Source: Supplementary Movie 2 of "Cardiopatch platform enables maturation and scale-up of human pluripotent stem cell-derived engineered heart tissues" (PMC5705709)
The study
The authors make cardiomyocytes from human induced pluripotent stem cells (hiPSCs; line DU11, from BJ fibroblasts), embed them in a fibrin/Matrigel hydrogel held by a square nylon (Cerex) frame, and culture these "cardiopatches" free-floating on a rocking platform. They test tissue structure, electrical activity, contractile force, larger patch sizes and implantation in rodents.

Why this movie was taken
It belongs to the basic functional description of the small patch. It is an ordinary colour view of one 7 x 7 mm patch after 3 weeks of 3D culture, in one well of a 12-well plate. There is no fluorescent marker and no electrical pacing. The square border is the frame (cut 9 x 9 mm outside); the tissue fills its 7 x 7 mm opening. Single panel, 354 frames; frame interval and duration not stated, no clock or scale bar visible. Cell number is not given in the caption (probably 1 million per patch). Whether the plate was rocked or moved during filming is not stated.

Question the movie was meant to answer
Does the unstimulated tissue or its frame move or change shape, and if so, where, how and how regularly?

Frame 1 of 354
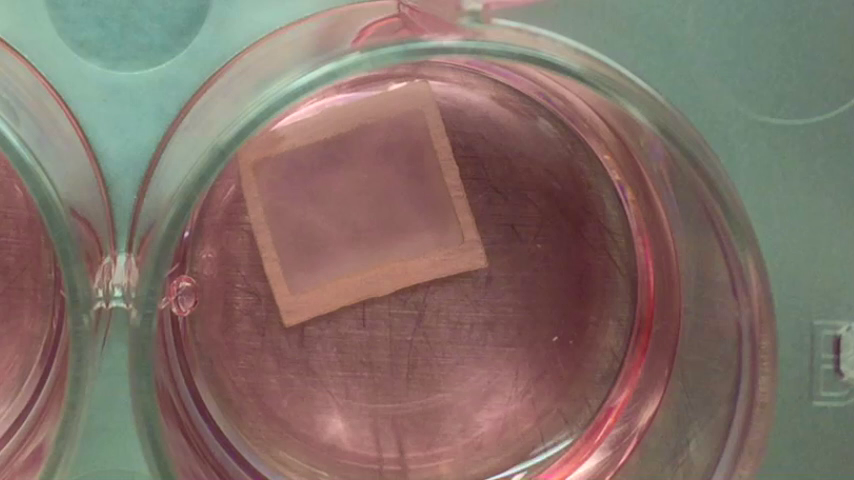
The patch is a sheet of human iPSC-derived cardiomyocytes that, after three weeks, should have remodelled their fibrin/Matrigel gel into a thin muscle anchored to a nylon frame. In such tissue, some immature cardiomyocytes typically depolarise on their own. Gap junctions pass the action potential to neighbours, calcium enters and triggers further release from the sarcoplasmic reticulum, and myosin pulls on actin until calcium is cleared and the cells relax. Because the frame holds the tissue's edges, shortening should appear as tension pulling the sides inward, with the flexible nylon springing back in relaxation. With no pacing, any regular beat would have to arise within the tissue, and near-simultaneous pulling on all sides would suggest electrical coupling, although this view cannot see the action potential itself.

Here the tissue spans the whole opening as a continuous, translucent sheet, with no evident hole or detachment from the frame, so cells and matrix have withstood their own tension. Its faint paler haze probably reflects uneven thickness or cell density. The frame side facing the well centre already bows slightly inward, by roughly 0.15 mm, while the side toward the neighbouring well bulges a little outward. Standing tissue tension may contribute, but the mixed pattern also suggests a slightly cupped sheet or an unevenly cut frame. One frame cannot distinguish rest from a weak contraction. The patch lies unclamped near the well wall, so whole-frame drift must be separated from bending.

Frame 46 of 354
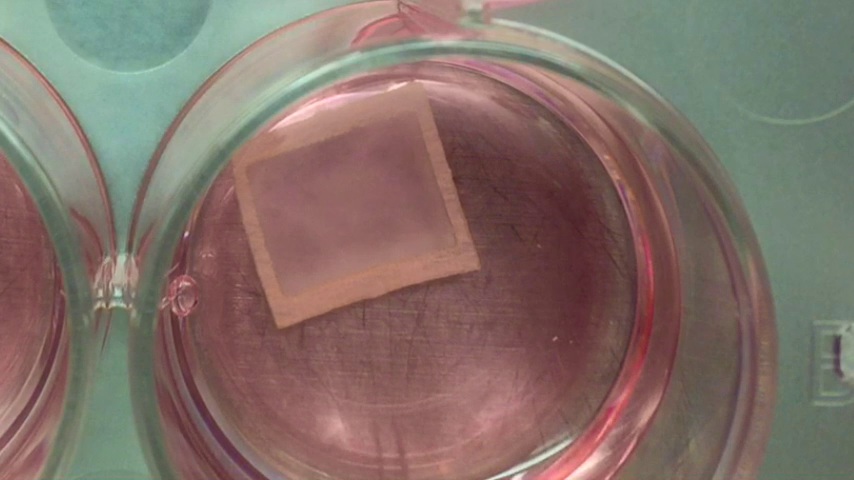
The cardiomyocytes complete one spontaneous contraction and are near the peak of a second by frame 46. The first starts at about frame 2 and peaks near 8: the wall-side arm of the frame is drawn into the opening while the side facing the well centre bows the opposite way, toward the tissue. The distance between them falls by about 0.1 mm, roughly 1.5% of the 7 mm opening, and has mostly recovered by about 16. Two opposite sides moving toward each other and then springing back is what shared sarcomere shortening against elastic nylon should produce; drift or flowing medium would carry both sides the same way.

During that beat the whole patch also slides about 0.25 mm toward the neighbouring well without turning, while the plate stays fixed, and the displacement remains after the muscle relaxes. The tissue then rests until about frame 40, when the same shortening begins again. Two onsets cannot establish a rhythm, but the long rest and fresh start show that the muscle, not fading flow, supplies the energy. A small out-of-plane tilt may add to the apparent shortening.

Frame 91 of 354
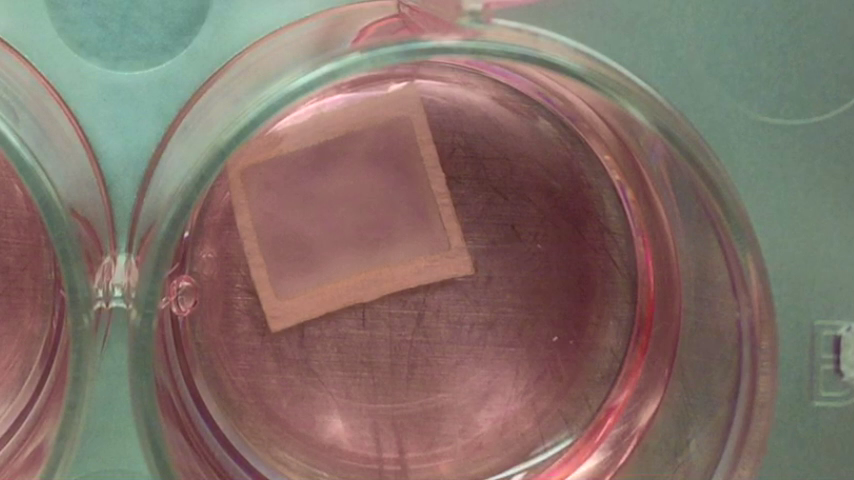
The second contraction peaks at about frame 47 and relaxes by about 57; the muscle then rests until about 82, when a third begins, peaking near 88 and partly relaxed at 91. Each again shortens the tissue by about 0.1 mm between the wall-side arm and the side facing the well centre, which bows further inward and then springs back. Shortening takes about six or seven frames and relaxation nearly ten, as expected when cross-bridges form quickly after calcium release and let go more slowly as calcium is pumped away.

The patch travels only while its muscle is active. As the tissue shortens, the wall-side arm is pulled inward and the opposite side is drawn slightly back toward the wall; as it relaxes, the wall-side arm does not return and the opposite side is pushed outward beyond its starting place. Each beat therefore leaves a net step. Unequal drag, or contact with the plastic at the wall or floor, could act as this ratchet.

The first three onsets are 38 and 42 frames apart, the first real evidence for a regular internal pacemaker.

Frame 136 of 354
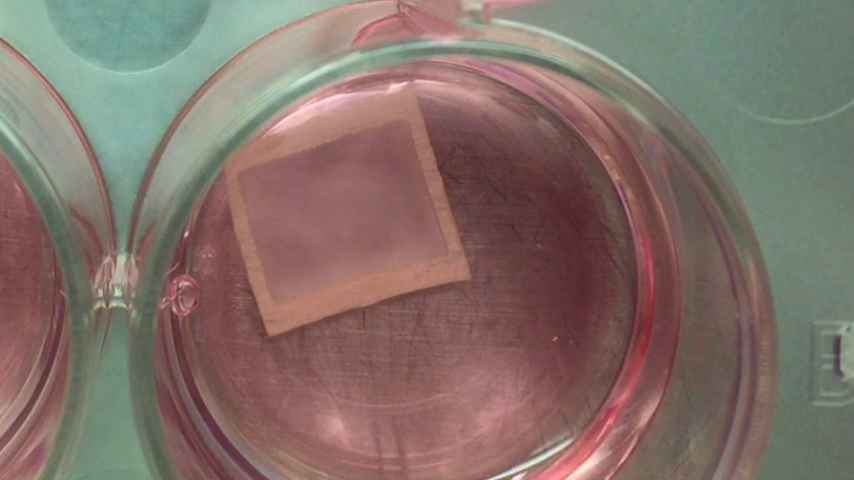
The third contraction finishes relaxing by about frame 100, the cardiomyocytes rest, and a fourth shared beat runs from about 122 to the end of this interval. Its peak is near 129, when the opening is shortest; by 136 the frame has largely sprung back. The plate stays fixed while the patch makes another step toward the neighbouring well and away from the wall-side arm, which stops as relaxation ends.

The shortening is uneven. Between the wall-side arm and the side facing the well centre it is about 1.5% of the opening, but across the other direction only about 0.3%, even though the flanking arms are narrower. Cells in the sheet need not be pulling harder one way: the flanking arms probably flex and let the patch cup slightly, so that some of the apparent shortening may be out-of-plane bending. The inward movement of the several sides begins within about two frames, which suits gap-junction coupling across the sheet but is too coarse to follow a wave of excitation.

With onsets now near 2, 40, 82 and 122, the rhythm is regular at about 40 frames.

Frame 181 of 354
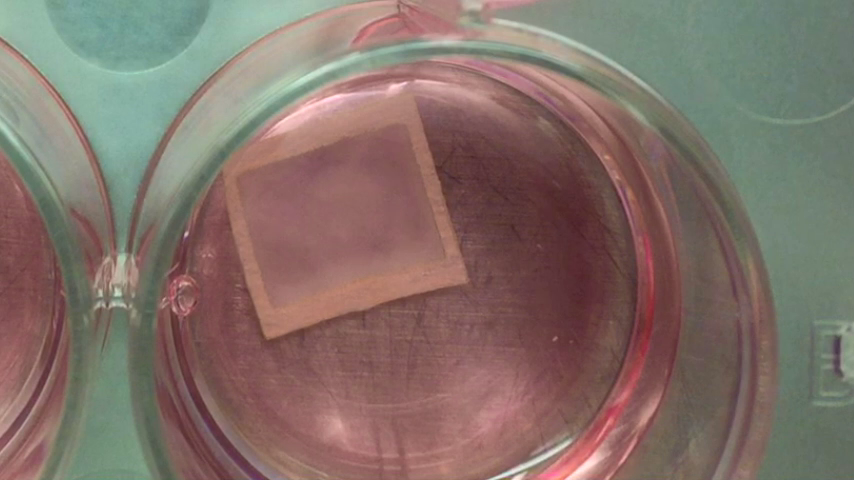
The cardiomyocytes rest from about frame 138 to 160, fire a fifth spontaneous contraction that peaks near 167, and are relaxed again by about 177, so frame 181 shows rest. The wall-side arm and the side facing the well centre again approach by about 0.1 mm and spring back, while the fixed plate rules out camera motion. The slight inward bow of the centre-facing side at 181 is the frame's standing shape, present since the start; each beat only deepens it briefly.

Onsets near 2, 40, 82, 122 and 161 are 38–42 frames apart, with nearly equal shortening each time. Such spacing suits a pacemaker within the tissue: in hiPSC-derived cardiomyocytes, too little inward-rectifier potassium current leaves the resting potential depolarised and unstable, allowing spontaneous action potentials (PMC6990378). Equal beats suggest that much the same mass of muscle is recruited each time. At ordinary video speed this would be about 45 beats per minute, but the frame interval is unknown.

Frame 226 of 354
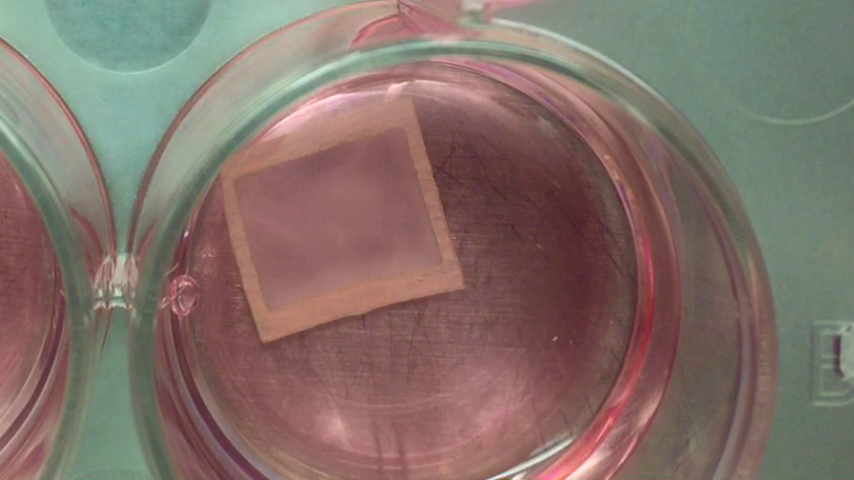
The cardiomyocytes rest longer than usual, then fire a sixth spontaneous contraction. The patch holds its position and outline from 181 through about 211; shortening begins near 212, peaks near 218 and has largely relaxed by 226. The wall-side arm and the side facing the well centre again close by about 0.1 mm, and the inward bow of the centre-facing side deepens and then recovers to its resting depth.

This onset comes about 51 frames after the last, against 38–42 before. The pacemaker cells may have drifted to threshold more slowly on this cycle, or an impulse may have failed to leave the pacemaker region; the movie cannot tell these apart. The beat itself is as strong as earlier ones, within their spread, so the delay reflects initiation rather than loss of contractility.

The patch travels unusually far in this beat: its corner nearest the well centre moves about 0.3 mm, the corner beside the wall about half as far, and the frame turns by roughly half a degree. Greater drag or contact at the wall could hold that corner back, although uneven pull in the tissue could also turn the patch.

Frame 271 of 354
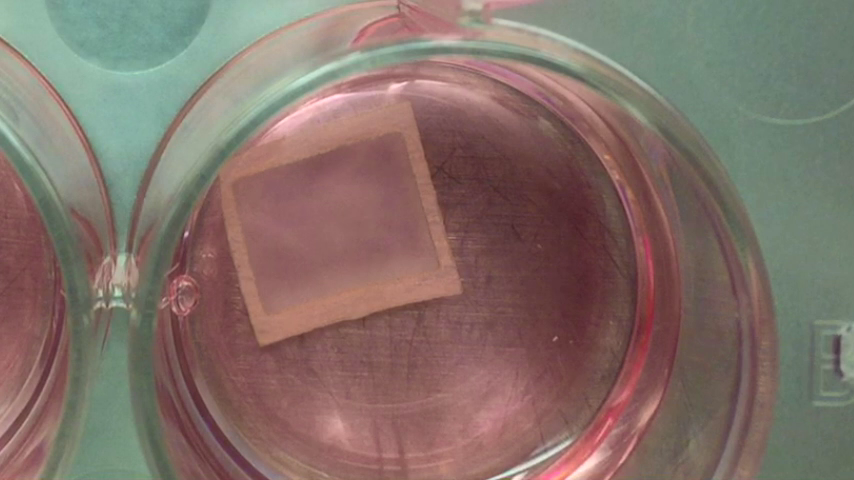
The cardiomyocytes rest until about frame 251 and then fire a seventh spontaneous contraction, with onset near 252, peak near 258 and relaxation largely complete by 267; at 271 the patch is at rest. The opening again shortens by about 0.1 mm between the wall-side arm and the side facing the well centre, and the extra inward bow disappears as the nylon springs back.

The onset comes 40 frames after the previous one, so the tissue returned at once to its usual rhythm after the single long pause. That argues against a progressive slowing, for example from cooling or fatigue, and for ordinary variation in a dominant pacemaker region.

The patch turns slightly again: the corner nearest the well centre moves farthest, and the corner beside the wall moves about two-thirds as far, so the step is translation plus a small rotation rather than a fixed pivot. The motion stops as relaxation ends, which links it to the contraction cycle and not to medium sloshing on its own schedule.

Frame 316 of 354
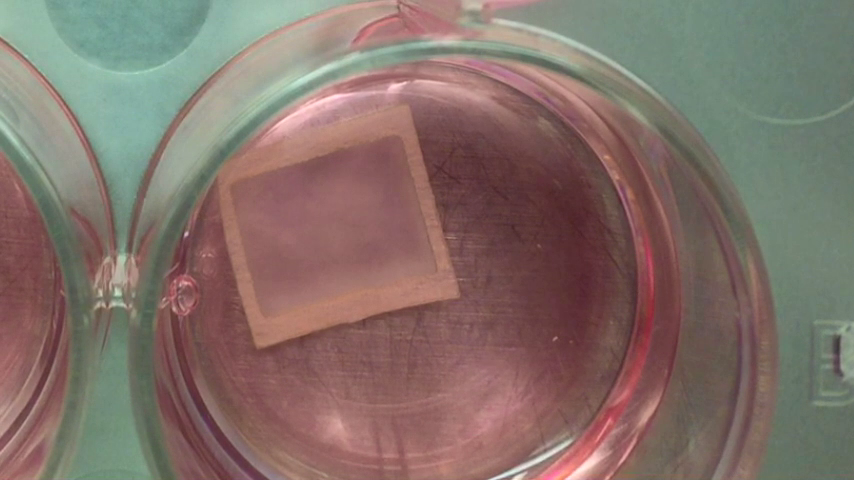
The cardiomyocytes rest until about frame 290 and then beat once more, an eighth contraction with onset near 291, peak near 297 and relaxation largely complete by 306. The two opposite sides of the frame again close by about 0.1 mm and spring back, so myosin is shortening the sheet and the nylon is re-extending it within some 16 frames.

The wall-side arm moves inward mainly during shortening, whereas the side facing the well centre advances mainly during relaxation. The patch has almost stopped by the time the muscle is slack, so it barely coasts: drag or contact with the plastic arrests it almost at once, and each step must be driven directly by the changing shape. The corner beside the wall moves about 60% as far as the one nearest the well centre, leaving a further small rotation.

This onset follows the last by 39 frames. The patch lies still between beats, so no extra beat of similar strength is hidden there. Shortening that recovers on opposite sides also makes outside pulses in the medium an unlikely cause.

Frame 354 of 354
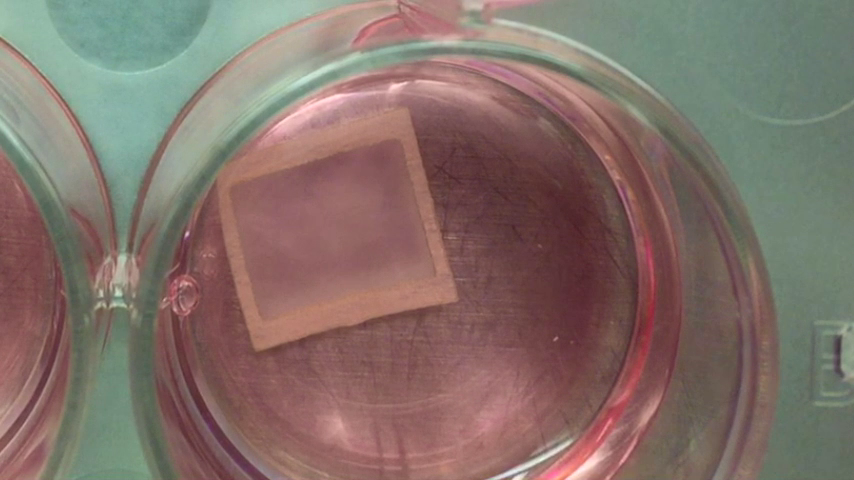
The cardiomyocytes rest through about frame 330, then fire a ninth spontaneous shared contraction, with onset near 331 and peak near 338. The frame springs back by about 346 and the movie ends with the tissue at rest. The wall-side arm and the side facing the well centre close by about 0.1 mm, as in every earlier beat, so the strength of contraction has not faded across the film.

The onset comes 40 frames after the last. Eight intervals average about 41 frames, seven of them within 38–42 and one of 51. With no pacing and a fixed plate, the source is most probably a dominant pacemaker region whose impulse reaches the other cells through gap junctions. The sides start moving within about two frames of each other, which fits that coupling, but the origin and path of excitation are not visible.

The patch again slides and turns slightly, the corner nearest the well centre moving farthest and the corner beside the wall about 60% as far. The tissue stays continuous and attached throughout, so after three weeks the sheet bears repeated loading without visible failure.

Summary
The patch is a sheet of human iPSC-derived cardiomyocytes whose shortening loads its nylon frame. In such tissue, a group of spontaneously depolarising cells can excite the rest through gap junctions. Calcium then triggers actomyosin shortening, and its removal allows relaxation.

The patch contracted and relaxed nine times, with onsets near frames 2, 40, 82, 122, 161, 212, 252, 291 and 331. Each time the wall-side arm and the side facing the well centre closed by about 0.1 mm, roughly 1.5% of the opening, peaked after six or seven frames and had largely sprung back by about 16. Each beat also left a step, while the plate stayed fixed. From frame 1 to 354 the patch travelled roughly 1.7 mm, judged from the size of its opening, and turned by two to three degrees, mostly in the second half. The tissue stayed continuous and attached.

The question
Yes: the unstimulated tissue changes shape, and it moves its frame. Opposite sides move toward each other and then recover, which drift or sloshing medium would not produce. Good examples are rest at 30–38 against peak at 47, and rest at 200–210 against peak at 218 and near-recovery by 228. The centre-facing side bows further inward at each beat, on top of a slight standing bow present from the first frame. Shortening across the other direction is much smaller, about 0.3%.

The rhythm is regular, at 38–42 frames between onsets, except for one interval of 51 between the fifth and sixth beats. Contraction strength does not fade. The beat rate is unknown without a frame interval; at about 30 frames per second it would be near 45 per minute. The sides start together within about two frames. At the 25–30 cm/s given for paced patches in the captions of Supplementary Movies 3 and 7, excitation would cross 7 mm in under 30 ms, so this view cannot show where a beat starts or how it spreads. Force is not measured.

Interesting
First, the steps accumulate instead of cancelling. The wall-side arm is pulled inward during shortening and does not return; the opposite side advances during relaxation, and the patch stops almost as soon as the muscle is slack. This resembles a ratchet from unequal drag, or from contact with the plastic, more than coasting. I am confident of the order, less sure of the cause. Blebbistatin should stop it; tracer beads and high-speed side views would separate swimming from crawling.

Second, one pause was about ten frames too long, yet the beat after it was of normal strength and the usual spacing returned at once. Slower drift to threshold on one cycle, or one impulse failing to leave the pacemaker region, could explain it. Confidence in the pause is high, in its cause low. Longer recording with calcium or voltage mapping would show whether the origin shifts or an impulse is blocked.

Third, shortening is far larger in one direction. The narrow flanking arms may let the patch cup, so some apparent shortening could be out-of-plane bending. Uneven cell alignment is another possibility. Confidence is low to moderate. A side camera would test cupping, and staining for sarcomere orientation would test alignment. Later beats also turn the patch, the wall-side corner moving only half to two-thirds as far as the opposite one; recentring the same patch would show whether the wall causes this.

